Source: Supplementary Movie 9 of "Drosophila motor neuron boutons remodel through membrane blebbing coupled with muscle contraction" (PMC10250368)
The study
The authors film the neuromuscular junction of live, partly dissected third-instar Drosophila larvae, where motor neuron endings contact body-wall muscle. They ask how motor neurons that are already wired add new boutons (the round swellings that house synapses), with and without stimulation. Larvae are not anaesthetised, so muscle can contract and the tissue may shift or change focus.

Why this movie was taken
It is an unstimulated (at rest) example, to set beside movies taken after high-potassium stimulation. The same field is shown twice. Left, "Membrane": neuronal membrane, UAS-CD4-GFP. Right, "F-actin": UAS-Lifeact-Ruby, which binds filamentous actin. Both are driven in all neurons by NSyb-Gal4 and shown in grey; muscle is not labelled. Live imaging was by spinning disk confocal, with movies analysed as maximum projections. The printed clock runs from 00:00 to 30:49, most likely min:s, over 87 frames (about 21 s apart if even). No scale bar is visible in the first and last frames. An arrow added by the authors may mark a site of interest.

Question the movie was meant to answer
At rest, does the shape of the nerve terminal change over time, and how is F-actin distributed relative to the membrane wherever it does?

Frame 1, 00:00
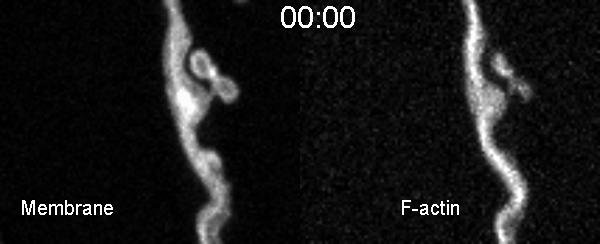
The motor neuron terminal here is a branch already wired onto body-wall muscle, which is unlabelled and fills the dark space around it. Such branches normally carry boutons, swellings that hold synaptic vesicles and release glutamate onto the muscle, and as the larval muscle grows the neuron adds more to keep its drive matched. New boutons need membrane to be pushed or added outward, and the cortical actin beneath it could drive, resist or later stabilise that change. The experiment asks whether an unstimulated terminal remodels at all, and where F-actin sits if it does.

At the start the neuron has one main process with a broad swelling partway along it, and beside it two small round boutons joined by a narrow neck. CD4-GFP outlines these two as rings, as expected of membrane-bound compartments. Lifeact is strong and continuous along the main process, but weaker and patchy in the pair. The brightest CD4-GFP patch, in the swelling, has no equal Lifeact peak, so it is probably folded, overlapping or internal membrane. A small bump farther along also has little Lifeact of its own. The side of the process opposite the pair is smooth, with no outgrowth. One frame cannot tell whether the pair is newly formed or long established.

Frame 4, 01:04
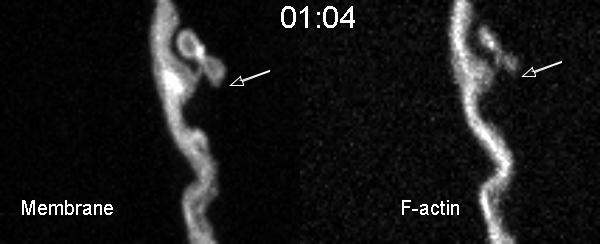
The outer bouton of the pair begins to push out membrane without any stimulation. Its rounded end, facing away from its partner, becomes slightly angular by 00:21 and draws into a short blunt tip by 01:04, where the authors' arrow points. The change builds step by step over about a minute. The inner bouton keeps its ring shape and the main process its outline while the whole branch drifts together, so tissue movement alone does not explain it, though a slight tilt or refocus of this bouton could contribute, since its CD4-GFP ring also becomes less distinct.

Lifeact stays weak in this bouton, with no clear build-up at the tip. That gives no sign of a dense actin network pushing the membrane; pressure bulging a weakly supported cortex, as in blebbing, is possible, but sparse filaments could go undetected. The swelling on the main process tapers toward the pair's neck, so the pair probably attaches there. Whether this tip becomes a bouton or retracts is still open.

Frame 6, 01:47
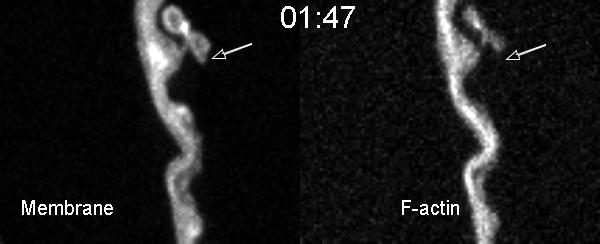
The outer bouton keeps its outgrowth and draws it out further, so the membrane has now advanced for well over a minute at rest instead of snapping back. The tip is still blunt at 01:26, then narrower and slightly longer by 01:47, about a fifth of the bouton's own width beyond its starting edge. The inner bouton and connecting neck keep their shape as the whole branch drifts, and the bouton's CD4-GFP outline is again visible around a dimmer centre, which makes blur a weaker explanation for the tip.

Lifeact remains in the bouton's body at roughly two-thirds of the inner bouton's level, but is almost absent from the outgrowth, so the membrane is moving ahead of the detectable actin. Membrane pushed out by internal pressure fits this, although a taper is less typical of a bleb than a round bulge, and sparse filaments or a pull from outside attachments remain possible. The bump on the main process persists without clear growth, so remodelling is local.

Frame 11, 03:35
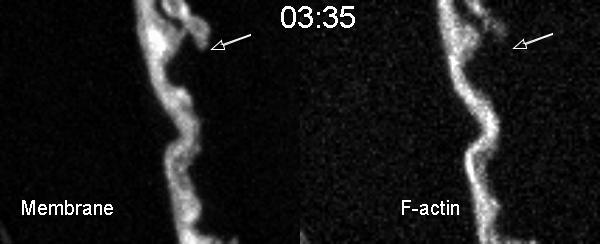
The outer bouton keeps extending its outgrowth, more slowly than before, and turns the narrow tip into a broader, blunter end by 03:35. The edge moves a little farther out in most frames, reaching about a third of the bouton's width beyond its starting position, so the membrane has now been advancing for about two and a half minutes at rest. This is longer than a brief twitch would explain. The branch as a whole drifts, carrying the inner bouton partly out of view, while the swelling and bump keep their shapes.

Lifeact stays in the bouton's body until 02:52 and is a little weaker at 03:13 and 03:35, while CD4-GFP outlines body and outgrowth clearly. Only a trace of Lifeact enters the outgrowth, so membrane still leads actin. A thinning actin cortex that lets pressure widen the tip would fit, but a small focus shift could also dim the body. No actin-rich front appears. The side process at the far end of the branch has drifted into view, so it is not evidence of new growth.

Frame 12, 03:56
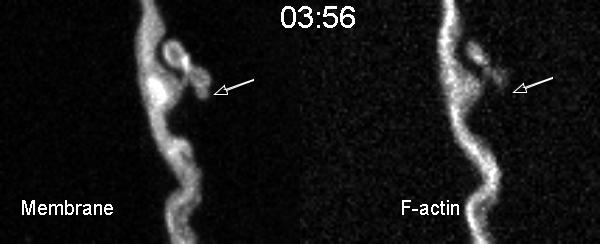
The outer bouton's outgrowth now looks like a small rounded bud, set off from the bouton by a shallow waist, where at 03:35 the two formed one elongated lobe. It also reaches a little farther, to more than a third of the bouton's width beyond the starting edge, so the membrane is still being pushed out as it rounds up. The whole branch jumps back along its axis in this interval, a shift of tissue or stage and not growth, and the accompanying change of focus may have exposed a waist that was already there.

Lifeact persists as faint patches in the bouton's body and is barely detectable in the bud, although CD4-GFP there is already almost as strong as in the body. The inner bouton stays clearly labelled, which makes general bleaching a poor explanation. A rounded, actin-poor bud fits pressure-driven, bleb-like bulging better than the earlier taper did, though sparse filaments could still be missed. A thin CD4-GFP strand now links the swelling to the pair's neck, supporting attachment there.

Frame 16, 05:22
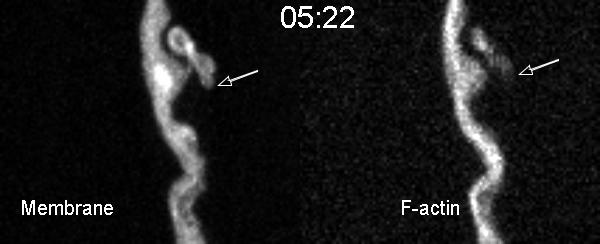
The outer bouton is still enlarging its bud, but each frame now adds little, so the growth that began at the start is slowing after five minutes at rest. By 05:22 the bud's edge lies about two-fifths of the bouton's width beyond its starting position, and the inner bouton and main process have kept their widths over the same time. The waist is shallower at 04:18 and clear again by 05:22; small changes in tilt or focus could account for that, while the bud itself persists.

Lifeact in the bouton's body has declined by about a fifth since the start with no matching loss of CD4-GFP. It enters the base of the bud at roughly a third of the body's level and fades before the membrane's end. This would fit a few filaments starting to follow the membrane, as when a cortex re-forms beneath a bleb, but so small a signal could also be unbound reporter. The strand from the swelling to the neck recurs, strengthening the case for attachment there.

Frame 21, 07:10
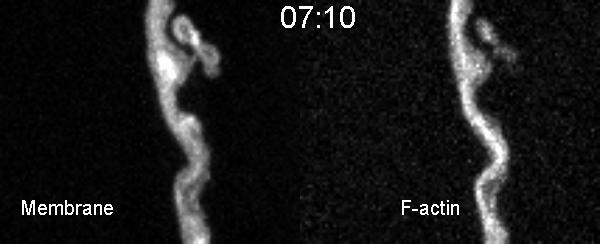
The outer bouton almost stops lengthening its outgrowth but keeps filling it out as a rounded bud. The edge advances only slightly between 05:44 and 07:10, while the bud widens to about three-quarters of the bouton's own width. A waist sets it off in most of these frames, so the one seen at 03:56 was more than a momentary focus effect, although tilt could still affect how sharply it shows. The deformation has now lasted about six minutes at rest, while the inner bouton and main process keep their form.

Lifeact stays patchy in the bouton's body and drops to about a third of that level or less in the bud. It does not build up there over these frames, even though CD4-GFP is strong, so a cortex re-forming in the bud has no added support yet. The bud may be held by a balance of internal pressure and membrane tension, or by filaments too sparse to detect. It sits on a broad base, not a narrow bouton neck.

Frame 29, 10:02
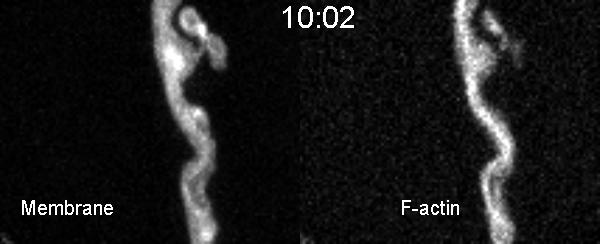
The outer bouton holds the full length of its outgrowth for a further three minutes while the bud and its waist both widen slightly. That makes the contour smoother: the waist is plain through 08:36, shallower from 09:40, and by 10:02 bouton and bud form one elongated lobe with a blunt end. The tip does not withdraw, and the bud is now more than four-fifths as wide as its parent, so the waist is probably being filled out more than the bud is being absorbed. Slight tilt could also hide part of the waist.

Lifeact in the bud is rising. From 07:31 to 10:02 it climbs to roughly half the level in the bouton's body, while the bud's CD4-GFP changes much less. Filaments are therefore probably entering the bud after its membrane was already in place, the order expected when a cortex re-forms under a bleb; reporter diffusing in with the cytoplasm could contribute. No bright front forms at the tip, and no retraction accompanies the rise. The inner bouton and the main process, with its bump, keep their forms.

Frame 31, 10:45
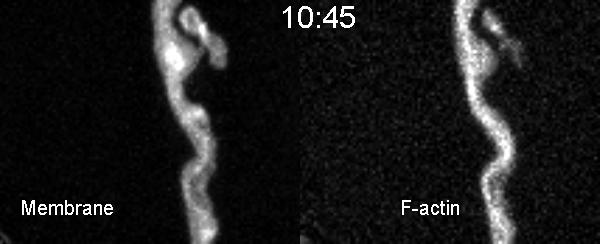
The outer bouton holds its elongated, blunt-ended form, and its reach does not visibly change over these 43 seconds. The waist stays shallow, with only a slight irregularity along one flank at 10:23, so the smoothing noted at 10:02 is more than a single-frame effect.

Lifeact forms a faint streak along this bouton at 10:23, continuous with the neck, and narrows toward the tip by 10:45, ending close to the membrane's end. It keeps the higher level in the outgrowth that it gained in the preceding minutes, so the lobe now contains some filaments and is no longer nearly actin-free. The streak is narrower than the CD4-GFP outline in these frames, so these filaments could help hold the lobe as a sparse core, but single frames are too noisy to fix their arrangement. No advance or retraction accompanies the signal, so it says little about force. The inner bouton and main process keep their outlines.

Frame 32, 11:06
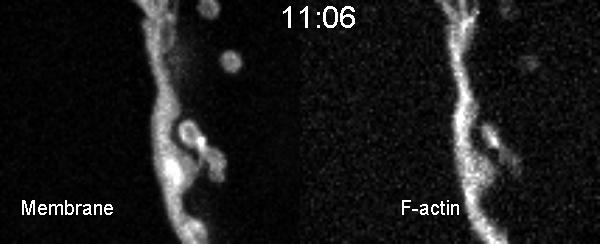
The whole branch moves along its axis by more than the length of the bouton pair within one 21 s interval, and the pair, its neck and the swelling move together with nearly unchanged spacing. This is muscle or stage movement, not growth.

The outer bouton keeps its reach through the shift, and its outgrowth again shows a waist, with a notch on each flank. The waist that softened by 10:02 was therefore not lost for good, although a change of tilt could also affect it. Lifeact in this bouton is a patchy trace extending into the outgrowth, while the inner bouton and neck stay clearly labelled. The CD4-GFP strand between neck and swelling shows well, strengthening the case for attachment there.

The shift also brings into view two round CD4-GFP bodies with weak Lifeact and no visible link to the branch. The edge of the nearer one already showed at 00:00, at the same distance from the branch, so it is not new; the other lay outside the earlier view. They could be boutons on very thin necks or detached membrane.

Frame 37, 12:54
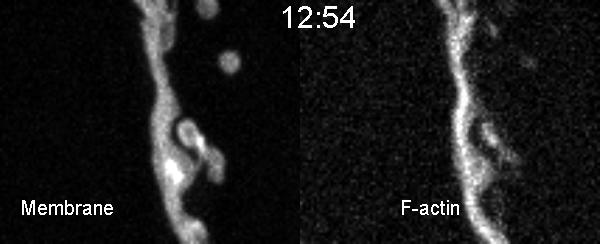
The outer bouton neither extends nor withdraws its outgrowth over these 108 seconds, although the branch now lies almost still. The waist varies in depth from frame to frame: the outer flank is nearly smooth by 12:54, while the flank facing the main process keeps a shallow notch. With little tissue movement to blame, this suggests a compliant membrane whose contour fluctuates, though slight tilt cannot be excluded. The bud has still not become a separate bouton.

Lifeact forms an irregular streak from the neck into this bouton and continues into the bud at close to half the body's level, without accumulating at the tip. The bud therefore keeps most of the filaments, or reporter, that it gained earlier. The looser pattern at 12:54 is doubtful, because similar patches appear where CD4-GFP shows no neurite, probably from movement while that channel was recorded.

The two separate round bodies keep their positions relative to the branch, so they are probably anchored to the tissue and not floating freely, but no connecting neck is visible.

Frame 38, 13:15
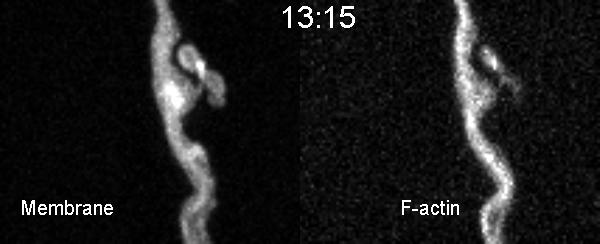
The whole branch shifts back along its axis within this interval, reversing about two-thirds of the displacement seen at 11:06. The paired boutons, their neck and the swelling keep their spacing, so muscle or stage movement carried them and the neuron did not grow or retract.

The outer bouton passes through the shift with its reach essentially unchanged, still ending in a blunt outgrowth with a shallow notch on the flank facing the main process and now a matching one on the outer flank. Survival of the facing notch through the displacement makes it more likely a real feature of the membrane, with tilt changing how clearly it shows.

Lifeact is clear in the inner bouton and neck, then drops to a thin, broken trace in the outer bouton, with no build-up at the tip. The stray patches of 12:54 are gone, which supports their being movement artefacts. The bump on the main process is fully back in view, still without a matching Lifeact peak.

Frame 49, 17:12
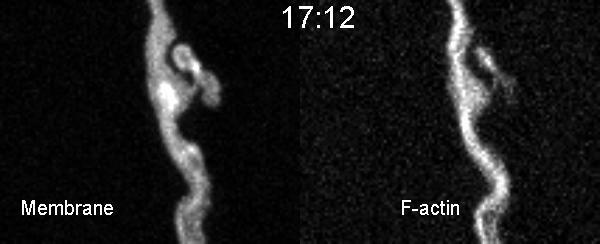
The outer bouton keeps the length of its outgrowth for another four minutes at rest but continues to broaden it slowly. The bud reaches about nine-tenths of the bouton's own width by 17:12, while the inner bouton and main process keep theirs, so this is unlikely to be a general focus effect. The contour still fluctuates around that trend: it is a fairly smooth, blunt lobe at 14:41 and 15:03, looks more compact at 15:46 and 16:29, and has a shallow waist again by 17:12. The bud shows no narrow neck of its own, so it is not a separate bouton.

Lifeact in this bouton changes pattern from frame to frame, a streak at 15:46 and broken patches at 16:29, and these details are close to noise. Its average level is clearer: the bud now holds more than half as much as the bouton's body and far more than in the first minutes, with no tip concentration. In the inner bouton Lifeact is higher than it was between four and ten minutes, with unchanged CD4-GFP.

Lifeact also traces the thin strand between swelling and neck at 14:41, 16:29 and 17:12, matching the CD4-GFP strand. The pair is therefore probably joined to the main process by a narrow neck containing some actin filaments.

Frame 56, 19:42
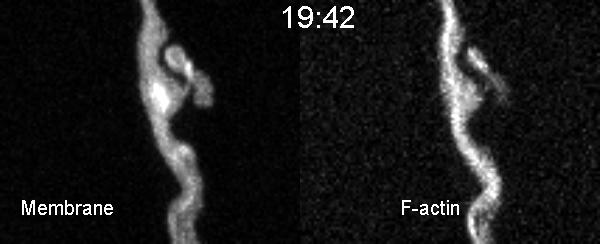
The outer bouton completes the slow broadening of its bud: over these two and a half minutes the outgrowth becomes about as wide as the bouton it came from, without lengthening or withdrawing. Its CD4-GFP outline is a stubby lobe with a faint waist that varies from frame to frame, looking slightly more squared at its end by 19:42, while the branch drifts only slowly. A classic bleb expands for tens of seconds and is retracted over one to two minutes once a cortex has re-formed inside it (PMC4632591). This outgrowth has kept its reach for far longer, so something probably stabilises it, perhaps a weak cortex or attachment to surrounding tissue.

Lifeact runs from the inner bouton through the neck and then drops sharply. Within the outer bouton it varies from diffuse haze at 17:33 to a hook at 17:55 and a narrow streak at 19:42, but on average it now reaches almost to the membrane's end, at about two-thirds of the level in the bouton's body. Actin has therefore probably caught up with a membrane that first advanced without it. There is still no build-up at the tip, and the frame-to-frame pattern is too noisy to show filament rearrangement.

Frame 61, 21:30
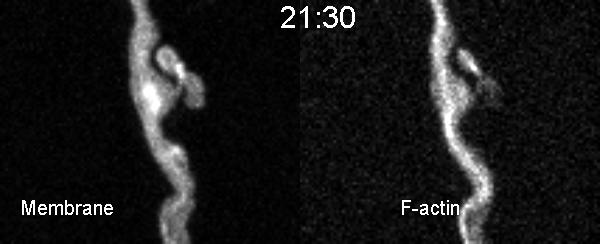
The outer bouton stays in its plateau, with its outgrowth neither extending nor withdrawing over these 108 seconds as the branch drifts slowly. Its CD4-GFP outline remains a stubby lobe with a faint waist, and its end is rounder again by 21:30, so the squaring at 19:42 was only a fluctuation. The deformation has now lasted about twenty minutes, which fits a stabilised shape better than a bulge about to retract, but it is still not a separate bouton.

Lifeact in this lobe is a narrow streak at 19:42, then a broader, dim haze from 20:04 onward. The haze fills more of the CD4-GFP outline without concentrating at the tip, and the shape does not change with it. A sparse, spread-out filament population could give this, as could unbound reporter or a small focus change.

At 21:08 and 21:30 the Lifeact-labelled strand from the swelling meets the pair near the outer bouton's base. The attachment is therefore probably at the outer end of the neck, so the two boutons may branch from a shared stalk.

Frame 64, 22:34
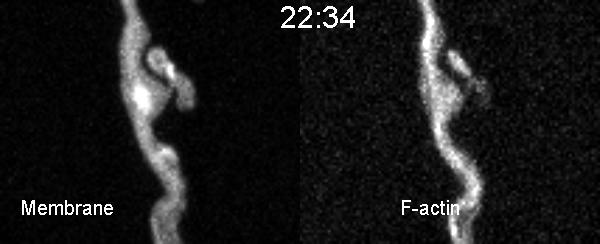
The outer bouton stays in its plateau for another minute at rest. Its CD4-GFP outline remains a stubby lobe, a little broader at 21:51 and slimmer by 22:34. Its reach is unchanged, and the difference is no larger than its earlier fluctuations, so the outgrowth is neither maturing nor retracting.

At 21:51 Lifeact traces the strand from the tapered edge of the swelling, curving past the outer bouton's base to the end of the inner bouton's neck. This supports the shared-stalk arrangement and suggests that filaments run through the stalk more densely than into the lobe. The strand is much less distinct in the later frames, probably because such a thin process is near the detection limit.

Within the outer bouton, Lifeact is a dim haze at 21:51 and 22:13, then a few brighter specks near the base at 22:34, away from the tip. A single frame of specks is too close to noise to show actin assembly, and the membrane does not respond to it.

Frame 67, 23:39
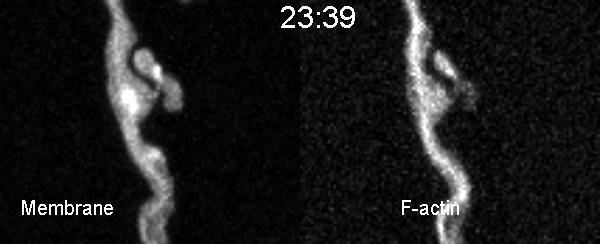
The outer bouton stays in its plateau for another minute at rest, neither extending nor withdrawing its outgrowth while the branch drifts slowly. Its CD4-GFP outline remains a stubby, blunt lobe about 22 minutes after the first tip formed, so the deformation is persistent but still not a separate bouton.

Lifeact in this lobe changes from specks at 22:34 to a thin streak at 22:56, then to loose, dim haze by 23:39. The specks were therefore not the start of an actin build-up, and the membrane follows none of these patterns. Averaged over a few frames the signal is well above background in both bouton and bud, so the lobe holds a weak but continuous actin population. The inner bouton differs: its Lifeact is more than twice as strong as in the outer bouton's body and repeatedly forms a compact rod running into the neck, narrower than the CD4-GFP outline. This bouton probably holds a stable axial bundle of filaments.

CD4-GFP again shows the thin strand from the swelling to the pair at 23:39, supporting the shared stalk.

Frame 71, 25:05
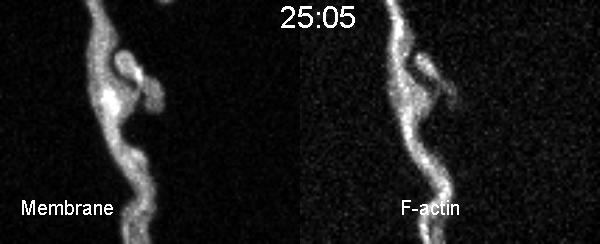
The outer bouton stays in its plateau for another 86 seconds at rest, neither extending nor withdrawing its outgrowth while the branch drifts slowly. Its CD4-GFP end looks a little squarer at 24:43 and rounder by 25:05, within its earlier range of fluctuation, so it is still not maturing into a separate bouton.

Lifeact in this lobe alternates between loose haze and a thin streak at 24:22 and 25:05. The streak continues from the neck and is narrower than the membrane outline. Its repeated return in this position makes a sparse filament core continuous with the neck more likely, although single frames are noisy. Averaged over these frames, Lifeact fills the outgrowth to near its end at about three-quarters of the body's level, so it is no longer the actin-poor bulge of the first minutes. No membrane movement follows the signal.

The neck holds the pair's brightest CD4-GFP throughout, probably because its closely apposed membranes blur together in so narrow a tube. At 25:05 the strand from the swelling meets the neck's outer end, again supporting the shared stalk.

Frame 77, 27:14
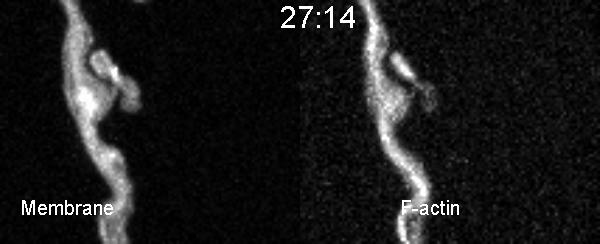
The outer bouton stays in its plateau for another two minutes at rest, neither extending nor withdrawing its outgrowth about 26 minutes after the first tip formed. The waist deepens at 25:26 and 26:09 and softens between them, and the end turns slightly squarer at 26:31, all within the earlier fluctuations. CD4-GFP now fills this lobe fairly evenly, and the inner bouton's ring has also become less distinct than it was in the first ten minutes. A change shared by both boutons points to tilt, focus or CD4-GFP building up on internal membranes, so it does not show that the lobe is thinner.

Lifeact in the lobe is a dim streak or haze until 26:52, then hints at a loose outline with a darker centre at 27:14. Sparse cortical filaments would look like this, but one frame cannot establish a cortex; the averaged signal shows only that actin occupies the bud as well as the bouton's body. The inner bouton's rod looks split between bouton and neck at 26:09 and is continuous again by 26:31, so its axial filaments persist. The swelling's tapered edge still meets the neck's outer end, consistent with the shared stalk.

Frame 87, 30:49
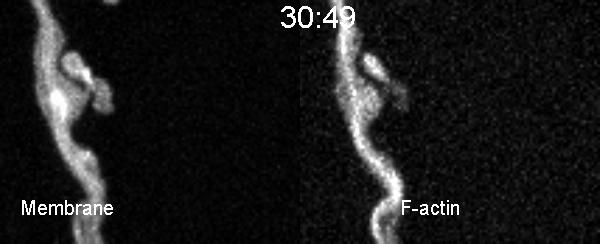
The outer bouton ends the recording still in its plateau, neither extending nor withdrawing its outgrowth in these last three and a half minutes. Its end is squarer at 28:18 and 30:06, and a shallow notch is clear again at 30:49, all within earlier fluctuations. A resting terminal thus pushed out a bud over its first six to seven minutes, broadened it until about 20 minutes, and kept it to the end without retracting it or giving it a narrow neck of its own. Such persistence suggests stabilisation after the initial push.

Lifeact in the lobe goes from loose haze to a thin streak at 29:44 and 30:06, so the outline hinted at 27:14 did not develop into a visible cortex. The bud nevertheless ends with about two-thirds of the Lifeact level of the bouton's body, where it had almost none while it was first extending. That order, membrane first and actin later, fits pressure-driven bulging followed by actin refilling, but pressure was not measured, sparse filaments may have contributed early, and unbound reporter could account for part of the refilling. F-actin remains concentrated in the inner bouton and neck.

The inner bouton's CD4-GFP ring fills in at 28:18 and only partly returns, as in the outer lobe.

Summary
A motor neuron terminal must keep established synapses in place while leaving its membrane able to add boutons as the muscle grows. Actin beneath the membrane could drive, restrain or stabilise such growth.

Here an unstimulated terminal remodelled at one site. At 00:00 two small boutons, joined by a narrow neck, lay beside the main process. The outer one became angular by 00:21 and had a blunt tip at 01:04. The tip kept advancing at a falling rate until about six to seven minutes, to roughly half the bouton's own width, and from 03:56 it was a rounded bud behind a shallow waist. The bud then broadened slowly until, by about 20 minutes, it was as wide as its parent. It held that form to 30:49, while its waist varied in depth. It neither retracted nor gained a narrow neck of its own.

The inner bouton, main process and bump kept their sizes. The large shifts at 03:56, 11:06 and 13:15 carried the whole branch together, so they were tissue or stage movement. What held the bud for so long is unknown.

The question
Resting shape change is clear: one bouton pushes out a bud and keeps it, while its neighbours change much less.

F-actin distribution changes in order. Lifeact is strong in the main process and clear in the inner bouton and neck. While the outgrowth extends it is nearly free of Lifeact (01:47, 03:56), although CD4-GFP already outlines it, and Lifeact in the parent bouton falls by about a quarter over the first six to seven minutes. Lifeact then rises in the bud, mostly between about 7 and 10 minutes, reaches near the membrane's end by 17 to 20 minutes, and stays at about two-thirds of the parent's level. No frame shows a build-up at the tip. Membrane first and actin later fits bleb-like extension followed by actin refilling. It is slower than classic blebs, which expand for 10 to 30 s and retract over one to two minutes (PMC4632591). The budding resembles one of two routes seen in potassium-stimulated terminals, where boutons either bud directly or follow filopodia (PMC6709223). Weak signal, unbound reporter and 21 s sampling limit this reading. Pressure was not measured, and one event shows neither frequency nor typical outcome.

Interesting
1. Two linked boutons differ in actin. The inner one often holds a compact Lifeact rod continuing into the neck, and its signal rises by about a third after 10 minutes without more CD4-GFP. The outer one, despite the refilling of its bud, ends with less than half the inner level. The outer bouton may be less mature or have a weaker cortex. The difference is fairly certain, its meaning is not. Staining for active-zone and postsynaptic markers after filming, plus higher-resolution actin imaging, would test this.

2. Two round CD4-GFP bodies lie off the branch at 12:54, with weak Lifeact and no visible link. The edge of one was already in view at 00:00, so at least that one did not form during the movie. They could be boutons on very thin necks or detached membrane. I am unsure which. Photobleaching a diffusible cytoplasmic marker in one would show whether it refills from the branch, and electron microscopy could reveal a neck.

3. The swelling keeps an intense CD4-GFP patch throughout, without an equal Lifeact peak. It may contain internal membrane or folds. The patch is clear, though the display is saturated there, and overlapping processes could also produce it. Separate optical sections, endosome markers and electron microscopy would distinguish these.

